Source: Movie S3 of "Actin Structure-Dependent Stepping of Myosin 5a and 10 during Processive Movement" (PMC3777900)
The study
The authors use single-molecule fluorescence microscopy on purified proteins, with no cells, to examine how two-headed fragments (HMM) of myosin 5a and myosin 10 behave on different actin structures: single filaments, and flat two-dimensional rafts of filaments cross-linked by fascin or by α-actinin.

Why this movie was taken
It shows mouse myosin 5a HMM on α-actinin-cross-linked rafts (rabbit muscle actin, chicken gizzard α-actinin); companion movies show the fascin rafts and myosin 10. The myosin carries calmodulin labelled with Alexa Fluor 488, so bright spots should be labelled myosin; in the assay, rafts can be labelled separately with rhodamine-phalloidin. Imaging is TIRF, which lights only a thin layer at the coverslip. The frames are a single greyscale panel without labels; that it is the myosin channel only is inferred. 100 frames; movies are stated to be captured at two frames per second and to play 2.5 times faster than real speed. ATP concentration for this movie and pixel scale are not given.

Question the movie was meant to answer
What do individual myosin 5a molecules do on an α-actinin-cross-linked actin raft over time?

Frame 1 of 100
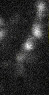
Myosin 5a HMM molecules are bound at several places along what is probably one actin raft: three bright spots and fainter signal further along line up on a slanting, gently bent track, while two more lie off to one side, perhaps on another raft. The actin is not visible, so the track is inferred from this alignment.

Each HMM has two motor heads on long lever arms that carry calmodulin, here the site of the Alexa 488 label. From other work, the heads alternate: ATP frees the rear head, the bound lead head swings its lever forward, and the freed head rebinds about 36 nm ahead, toward the actin barbed end. Slow ADP release keeps at least one head attached for many steps.

α-Actinin is a long cross-linker that spaces filaments widely and can join them in parallel or antiparallel. A raft may therefore offer tracks in both directions, neighbouring filaments to step onto, and cross-linkers that might obstruct a motor. The movie tests whether molecules run, pause, reverse or detach there.

One frame cannot separate walking from stalled motors. The elongated spots could be neighbouring molecules or movement during the exposure, and brightness is an uncertain count because calmodulin labelling can vary between molecules.

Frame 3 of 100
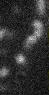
Myosin 5a HMM keeps exchanging along the raft, with some molecules apparently moving and at least one holding its place. Over about one second, the compact second-lowest bright spot on the track spreads into an elongated, dimmer signal, then peaks nearer its upper neighbour, so the two almost merge along the bend. This fits stepping along the filaments, blurred within each exposure, but molecules binding and leaving could produce the same pattern. Direction is uncertain, because neighbours are close enough to be confused between exposures.

Further down, the faint signal of the first frame becomes a distinct spot that brightens in place: probably a molecule that dwells there, joined by another or settling closer to the coverslip. The weak signal below it disappears, consistent with detachment. Beyond the track's lower end, another molecule appears, faint and then clear, either newly bound or walking in. Its position off the main line suggests a branch or a second raft.

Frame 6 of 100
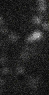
Myosin 5a HMM is turning over on the raft, and bound signal thins out over about 1.5 seconds. The distinct molecule low on the track drops sharply within one exposure, leaves a faint remnant, and is gone by the next, so its dwell was brief. Detachment is likely, although bleaching or movement out of the thin TIRF layer would look similar. The spot beyond the track's lower end fades more gradually with only a slight shift.

On the bend, the lower bright molecule holds its position for about a second while its neighbour stays just ahead. The pair then becomes one bright, elongated patch peaking near the neighbour's position. A pause followed by a run would explain this, but so would loss of the rear molecule as others bind ahead. The next molecule up separates from them and shifts slightly further up the track, consistent with slow stepping.

Weak signal also appears beside the main line, probably from new binding on nearby filaments; no reversal is clear.

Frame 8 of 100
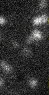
Myosin 5a HMM gains bound molecules over this second, reversing the earlier thinning. Above the bend, a weak spot brightens sharply within one exposure and then stays put, while a second signal strengthens beside it until the two overlap. This fits new arrivals at neighbouring sites, with the first molecule held by at least one head, though settling deeper into the TIRF layer could also brighten it. Another molecule appears at the far side of the field and dwells there, and one well off the lower track sharpens in place.

On the bend, the main peak barely moves while its trailing signal weakens. That suggests a paused molecule losing a neighbour, rather than steady walking.

A faint signal beside the track shifts downward over both intervals, opposite to the suspected upward stepping. It may be a molecule on an oppositely oriented filament, but it is too weak to exclude exchange. Lower down, one of two neighbouring spots vanishes while the signal beside it brightens and elongates, so detachment and rebinding probably continue.

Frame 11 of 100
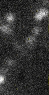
Myosin 5a HMM now shows its clearest sign of processive walking. The molecule at the far side of the field advances toward the main track over two successive exposures, then almost stops, consistent with alternating-head stepping followed by a pause. Behind it, another signal enters and strengthens, perhaps a second motor on a nearby filament.

Along the main track, weaker signals below the bend and the overlapping pair above it shift upward, while the low elongated signal dims as it shifts the same way. This strengthens the case for a shared upward polarity, though exchange between neighbours could mimic part of it.

The paused molecule on the bend stays bright for two exposures, then drops abruptly to a weak remnant. The isolated molecule off the lower track also disappears between exposures. Detachment is likely, with bleaching possible; a molecule at the near field edge brightens just as suddenly, suggesting binding.

The faint side signal now dwells, weakening my earlier suggestion of opposite movement.

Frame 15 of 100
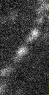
Myosin 5a HMM is walking and pausing on the same stretch of actin, and the movement still points one way. A faint molecule just below the top bright pair shifts upward through four successive exposures, about two seconds, which looks more like processive stepping than chance exchange. The one behind it shifts forward within one exposure, then holds while a second signal trails it, so it probably stepped and paused, or a neighbour bound ahead.

Farther down, a molecule in the middle of the track hardly moves but brightens sharply at the end, as weaker signal gathers behind it. Followers catching up with a stalled motor would explain this, as would new binding. The bright molecule at the near edge creeps upward and dims.

The top pair weakens and both far-side molecules fade to remnants, the follower after shifting upward. Detachment, bleaching or walking out of view could each contribute. No reversal is clear, so α-actinin may be joining mostly parallel filaments here.

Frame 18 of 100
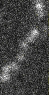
Myosin 5a HMM resumes walking after a pause: the bright molecule in the middle of the track, which had looked stalled, shifts upward in two successive exposures, then abruptly leaves only weak signal slightly further along. The small, same-direction shifts fit processive stepping, slowed perhaps by obstacles such as α-actinin. Detachment probably ended the visible run, though bleaching could do the same. Its weaker follower also creeps upward without catching it.

Lower down, another molecule advances along the track while signal builds behind it, and a bright spot appears near the lower edge by the last exposure. That may be the earlier edge molecule walking in, or a new one binding.

The molecule above the bend holds its place with signal trailing behind it, so dwelling and moving motors share this stretch. At the top, faint signal strengthens sharply, probably from arrivals, while the far-side remnants vanish. Frame-to-frame contrast varies, so modest brightness changes say little about molecule number. Movement remains upward, with no clear reversal.

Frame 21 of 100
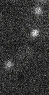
Myosin 5a HMM thins out along the raft, leaving a few separate molecules that make pausing and walking easier to tell apart. The molecule above the bend stays bright at nearly the same site for all 1.5 seconds, after the signal trailing it disappears within one exposure. Its neighbours probably detached or bleached, while it stayed bound, perhaps stalled at a cross-linker or waiting on slow ADP release.

At the top, the leading molecule moves toward the field edge and its follower also advances, mostly in the last exposure, so the leader may have walked out of view. A weak signal below the bend shifts the same way before fading. The lowest bright molecule creeps upward through the last exposures, then dims. An earlier jump by the molecule behind it is possible, but so is loss of that molecule.

These shifts support a shared upward polarity; again, no reversal is clear.

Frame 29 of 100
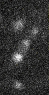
Myosin 5a HMM now travels both ways within this small area, so my suggestion that α-actinin joins mostly parallel filaments here looks too simple. Over about four seconds, the low molecule advances up the track in small shifts with a brief hold, the longest clear processive run so far. The top molecule also moves upward, dims and disappears at the field edge. Beside the main track, however, a newly appearing molecule shifts downward through successive exposures. Since myosin 5a walks toward barbed ends, it is probably on an antiparallel or crossing filament rather than reversing on its own.

The molecule above the bend dwells throughout. Late on, signal extends below it and becomes a separate spot farther down, perhaps another downward walker, though new binding would look similar. The downward walker's signal ends up displaced sideways as a second signal appears beside it, which fits exchange or a filament switch. A bright arrival low in the field probably bound from solution.

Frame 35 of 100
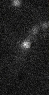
Myosin 5a HMM now occupies two places along the main track while other molecules move around them. The signal that separated below the long-dwelling molecule becomes a bright, compact molecule, shifts slightly further down in the first second, then stays almost still. It may be a short downward run that stopped, or new binding from solution. The low walker coming up from behind advances for about a second, dims and leaves only a trace, so it probably detached or bleached without passing this molecule. The trace then drifts down, but is too weak to call a walker. The lowest molecule shifts downward through successive exposures as it fades, supporting tracks of opposite polarity.

At the long dweller's own site, farther up, the faint signal lengthens and resolves into two: one moves outward to the field edge while the other stays and dims, consistent with one motor walking away from another. The site has now held signal for about eleven seconds, though not certainly from one molecule. An α-actinin obstacle, heads bridging two filaments, the end of a filament or a damaged motor could hold a motor there.

Another molecule appears for a single exposure, and one arrives at the top late.

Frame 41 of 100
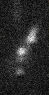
Myosin 5a HMM restarts after a short pause: the bright molecule that had held for about 2.5 seconds below the long dweller's site walks up the track in successive shifts over about 1.5 seconds, covering roughly one spot width, then slows almost to a stop behind a weaker molecule that barely moves. That weaker molecule sits at the long dweller's site, so a motor is still held there and may now block the one behind. The short pause was reversible, as a stall at an α-actinin link or with heads on two filaments would be. If the walker is the molecule that seemed to come down from the dweller, it has turned back, which would need a switch to an oppositely oriented filament; binding from solution needs no reversal. The two signals merge into one elongated patch, so small movements there can no longer be assigned.

Behind it, another molecule appears within one exposure and brightens in the next as its peak shifts mostly sideways, then holds. This fits a filament switch, or a second motor binding alongside as the first leaves. One more binds lower down in the last exposure. Molecules near the top and outer edge fade as they move out of view. No clear downward run appears this time.

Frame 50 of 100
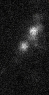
Myosin 5a HMM bunches on the upper track: motors gather at the long-held site and just behind it, and few visibly leave. The merged patch resolves into two molecules about one spot width apart, far enough to be several steps, and both are nearly stationary for about a second. The front one brightens sharply as they resolve, then dims, which fits brief binding beside it. The rear one then closes up, and they fuse into one broad, bright patch that stays within a small area for the last 2.5 seconds. This looks like a queue of motors, or motors on neighbouring filaments, held perhaps by α-actinin, a filament end or each other; new binding could also add signal.

Below it, the molecule that had recently bound behind the walker holds for about two seconds, with a small backward drift no larger than exchange or filament motion could cause. It then walks up toward the queue, slowly at first and fastest in the last exposure: another pause followed by a run.

A signal branches sideways from the queue and mostly fades within one exposure, fitting brief binding to a neighbouring filament. The lowest molecule vanishes early. Faint signal beyond the queue at the end may be a motor escaping it, or a new arrival.

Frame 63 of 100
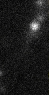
Myosin 5a HMM now gets past the crowded stretch: a molecule ahead of the queue walks almost steadily up the track for about 5.5 seconds, nearing the field edge. It probably left the queue, as the faint signal beyond it had hinted, so whatever holds motors there does not block every path. The bright follower, meanwhile, closes on the stalled molecule, slowing slightly, until their signals fuse into one elongated patch.

The patch then shrinks to one compact, bright spot and creeps upward, while weaker signal persists ahead. The front motor may have stepped on, or one of the pair detached or bleached; after fusion they cannot be told apart. Faint followers also move up from behind.

Near the lower outer edge, a faint molecule shifts steadily downward for about 4.5 seconds. This strengthens the case for an oppositely oriented filament nearby, perhaps in another raft. Two other molecules bind off the main track and soon vanish, one after shifting downward to the field edge.

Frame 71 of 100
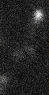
Myosin 5a HMM clears the crowded stretch. The bright molecule that had been creeping up the track walks on in the same direction for about four seconds, with only a brief hold midway, so whatever slowed motors here was temporary or could be stepped around. The weak signal ahead is lost within one exposure, and the earlier escapee fades out at the field edge, leaving the track ahead apparently empty. Midway, the bright spot stretches along the track and then becomes compact again, now dimmer relative to the background. No follower was visible closing from behind, so the spot probably already held two or more motors, which drew apart briefly before one detached or bleached.

Behind it the track is almost bare until two faint signals appear side by side near the end, probably new binding on neighbouring filaments.

Low on the outer side, another molecule shifts slowly downward, mostly late, while signal gathers beneath it. This modestly supports an oppositely oriented filament there, though exchange could contribute.

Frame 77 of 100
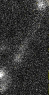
Myosin 5a HMM shows a run giving way to a pause, now on the stretch beyond the former queue. The leading motor advances quickly in the first exposure, then in smaller shifts, and almost stops for about a second before edging forward again near the field edge. Slowing in stages on a track with no visible motor ahead fits a local obstacle such as α-actinin, though an unseen motor or slow ADP release could also contribute.

Behind it, another molecule appears within one exposure, dims in the next and is gone by the third, so this was probably a brief binding. The paired faint signals lower down vanish early. A new molecule later binds on this stretch and holds, with weaker signal extending ahead of it.

Low on the outer side, the signal stays near one place for about two seconds, then resolves into two peaks that draw apart along the track. This could be motors leaving in opposite directions on antiparallel filaments, but new binding could mimic it.

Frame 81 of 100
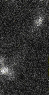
Myosin 5a HMM leaves the raft at both ends of the view as new molecules bind. The leading molecule resumes after its slow stretch, reaches the field edge in the first exposure and is nearly gone by the next, so it probably walked out; whatever held it was not permanent. The molecule lower on the same stretch dwells at one site for about 1.5 seconds, then vanishes in one exposure, consistent with detachment. A bright molecule appears farther up in that exposure, too distant to be the same motor walking; it probably bound there, or a fainter walker close behind brightened.

Low on the outer side, the two peaks keep separating: the lower shifts downward and fades at the edge while the upper creeps upward, which strengthens the case for antiparallel filaments. Beside the upper one, a second molecule brightens, resolves briefly, then falls to a weak remnant, fitting short-lived binding to a neighbouring filament.

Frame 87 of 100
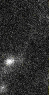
Myosin 5a HMM again shows dwelling and walking on nearby actin at the same time. The molecule near the upper end of the track stays within a small area for about 2.5 seconds, with only small back-and-forth shifts, then vanishes within one exposure. Detachment is likely, since bleaching would look the same but a walk to the field edge should have shown an advance. It therefore probably bound and stalled there, perhaps at an α-actinin cross-link, and was not a walker coming from behind.

Low on the outer side, the bright molecule creeps up the track over three seconds, moving most late on before nearly holding, which fits slow, interrupted stepping. Beside it a second signal brightens for one exposure, then dims abruptly, while weak signal continues shifting the same way. Partial label bleaching in one walking motor could explain this, as could exchange between motors on a neighbouring filament.

Another molecule appears below in the last exposure, newly bound or walking in. No clear downward run occurs.

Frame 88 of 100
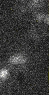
Myosin 5a HMM probably starts moving again low on the outer side, though in one half-second exposure walking and exchange are hard to tell apart. The bright molecule that had nearly held loses its compact peak, and a dimmer, elongated signal now lies further up the track, reaching the weak signal that was already ahead. A forward run blurred within the exposure would explain this, as would detachment or bleaching of the bright motor while others remain or bind ahead.

Below it, the molecule that had just appeared is gone from its site, and a bright one lies further up, behind the elongated patch. That fits the newcomer walking in quickly along the same polarity, but the weak signal already near this site could instead have gained a motor.

Along and beside the upper track, which was almost bare, several faint molecules appear together, most simply as new binding. No downward run is clear.

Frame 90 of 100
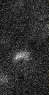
Myosin 5a HMM loses bound motors over most of the raft during this second, while a group low on the outer side keeps creeping up the track. The bright newcomer disappears from its site within one exposure, just as the rear of the elongated patch ahead brightens and the patch shows two peaks. It may have run up to join the motors there, but the jump is much longer than the patch's own shifts. Detachment or bleaching, with separate binding ahead, is just as plausible, which also weakens my earlier suggestion that it walked in quickly.

The patch then dims but shifts up the track over both intervals, and its forward edge advances too. This supports slow stepping by at least one motor, perhaps with another on an adjacent filament.

A weak signal below the newcomer's former site moves slightly downward, too faint to call a walker. At the top, a molecule brightens for one exposure and vanishes. The faint molecules along the upper track fade, consistent with brief binding or departure from view, and one beside it drifts downward as it dims.

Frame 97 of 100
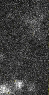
Myosin 5a HMM gives another downward run low on the outer side. The faint molecule I hesitated to call a walker shifts the same way through nearly the whole 3.5 seconds, faster early and slower late, as it brightens. It is therefore probably stepping on a filament of opposite polarity, perhaps joined by a second motor.

The patch ahead splits into two peaks: the rear holds for about a second, while the leading signal shifts sideways and trails downward in an arc. The leading motor may have switched onto a crossing filament, but a loosely held filament bending with its motors, or fresh binding, could look similar. By the time the rear peak is gone, only broad, faint signal remains near the arc; it shifts back upward and then vanishes, more like blurred, weakly held molecules than steady walking.

In the last exposure, two molecules appear beside the downward walker, probably newly bound. Other brief signals at the field edges suggest short binding events.

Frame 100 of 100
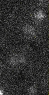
Myosin 5a HMM ends the movie with another burst of brief binding high on the raft. Three molecules become clear there within one exposure. The uppermost holds for the remaining second; the middle one shifts slightly downward through both later exposures while dimming, perhaps stepping on an oppositely oriented filament. The third moves inward once and is then lost, consistent with detachment or bleaching.

Low on the outer side, one of the two newly bound molecules stays almost still for about a second, then vanishes. The other drifts slightly down and fades. The downward walker's signal dims near the field edge, then returns brightly at the corner, so it is probably leaving, though a new arrival could add this signal. A faint pair in the middle of the field probably reflects late binding.

Overall, single motors run, pause, resume and detach, with runs in both directions. This suggests mixed filament polarity in α-actinin rafts, as no motor clearly reversed on one track.

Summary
Myosin 5a HMM binds actin with two heads that step alternately; from other work, each step is about 36 nm toward the barbed end, and the rear head leaves after releasing ADP and binding ATP [PMC7054003]. Over 49.5 seconds, motors bound, ran, paused and left. Several lay along one slanting track at 0 s, and most early runs went up it (about 4–14 s). From about 10–14 s a motor beside the track moved downward, and weaker downward runs followed low on the outer side (about 26–31 and 44.5–48 s). One site above the bend held signal from about 6 s until 29.5 s, though not certainly from one molecule. A second motor paused below it for about 2.5 s, walked up at 17–18.5 s and stopped just behind it. Motors bunched there until about 29.5 s. One had walked ahead to the field edge by 31 s; a bright spot, probably several motors, followed and left by about 39 s. Afterward the track held fewer motors, and short bindings were common, through detachment, bleaching or chance. α-Actinin probably supplies differently oriented filaments, as it commonly does in mixed-polarity bundles [PMC10046292], and perhaps obstacles, but neither it nor actin is visible.

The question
Individual motors on the presumed α-actinin raft walk processively in interrupted runs, pause and resume, and disappear by detaching, bleaching or leaving view. Clear runs cover roughly half a spot width per second in either direction. Different motors travel in opposite directions, but none clearly reverses on one track. The movie answers this partly. Walking is clearest in frames 8–15, 21–29 and 50–71; the long-held site in frames 13–60; pause and release in frames 30–39; opposite travel in frames 21–29 and 90–97. Crowding, half-second sampling and variable labelling often prevent following a single molecule. The companion fascin-raft movie also shows motors travelling both ways, so opposite travel in one view does not by itself mark α-actinin. Without an actin channel, scale or ATP concentration, the movie cannot give absolute speeds, confirm filament polarity or show how α-actinin rafts differ from fascin rafts or single filaments.

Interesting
1. One site above the bend held motors for over twenty seconds (frames 13–60), while motors elsewhere walked. α-Actinin, a filament crossing or a filament's barbed end could explain it. I am fairly sure of the site, unsure whether one motor stayed or several took turns, and unsure of the cause. Label α-actinin and filament ends, vary α-actinin density and ATP, and compare pause sites with single filaments.

2. Motors bunched behind that site, yet some got past it (frames 41–71). Motors may block one another until one leaves or steps to a neighbouring filament; in α-actinin bundles filaments lie about 35 nm apart [PMC10046292], close to one step. Confidence is moderate, because fused signals hide identities. Dilute labelled motors among unlabelled ones, and count photobleaching steps.

3. Some signals shifted sideways, one in an arc (frames 38–41, 90–97), perhaps switching filaments. Wide α-actinin spacing could make this depend on crossings or flexible filaments. Confidence is low, since new binding or a bending filament could mimic it. Image actin simultaneously with polarity-marked filaments, track motors at higher speed and precision, and vary the cross-linker.

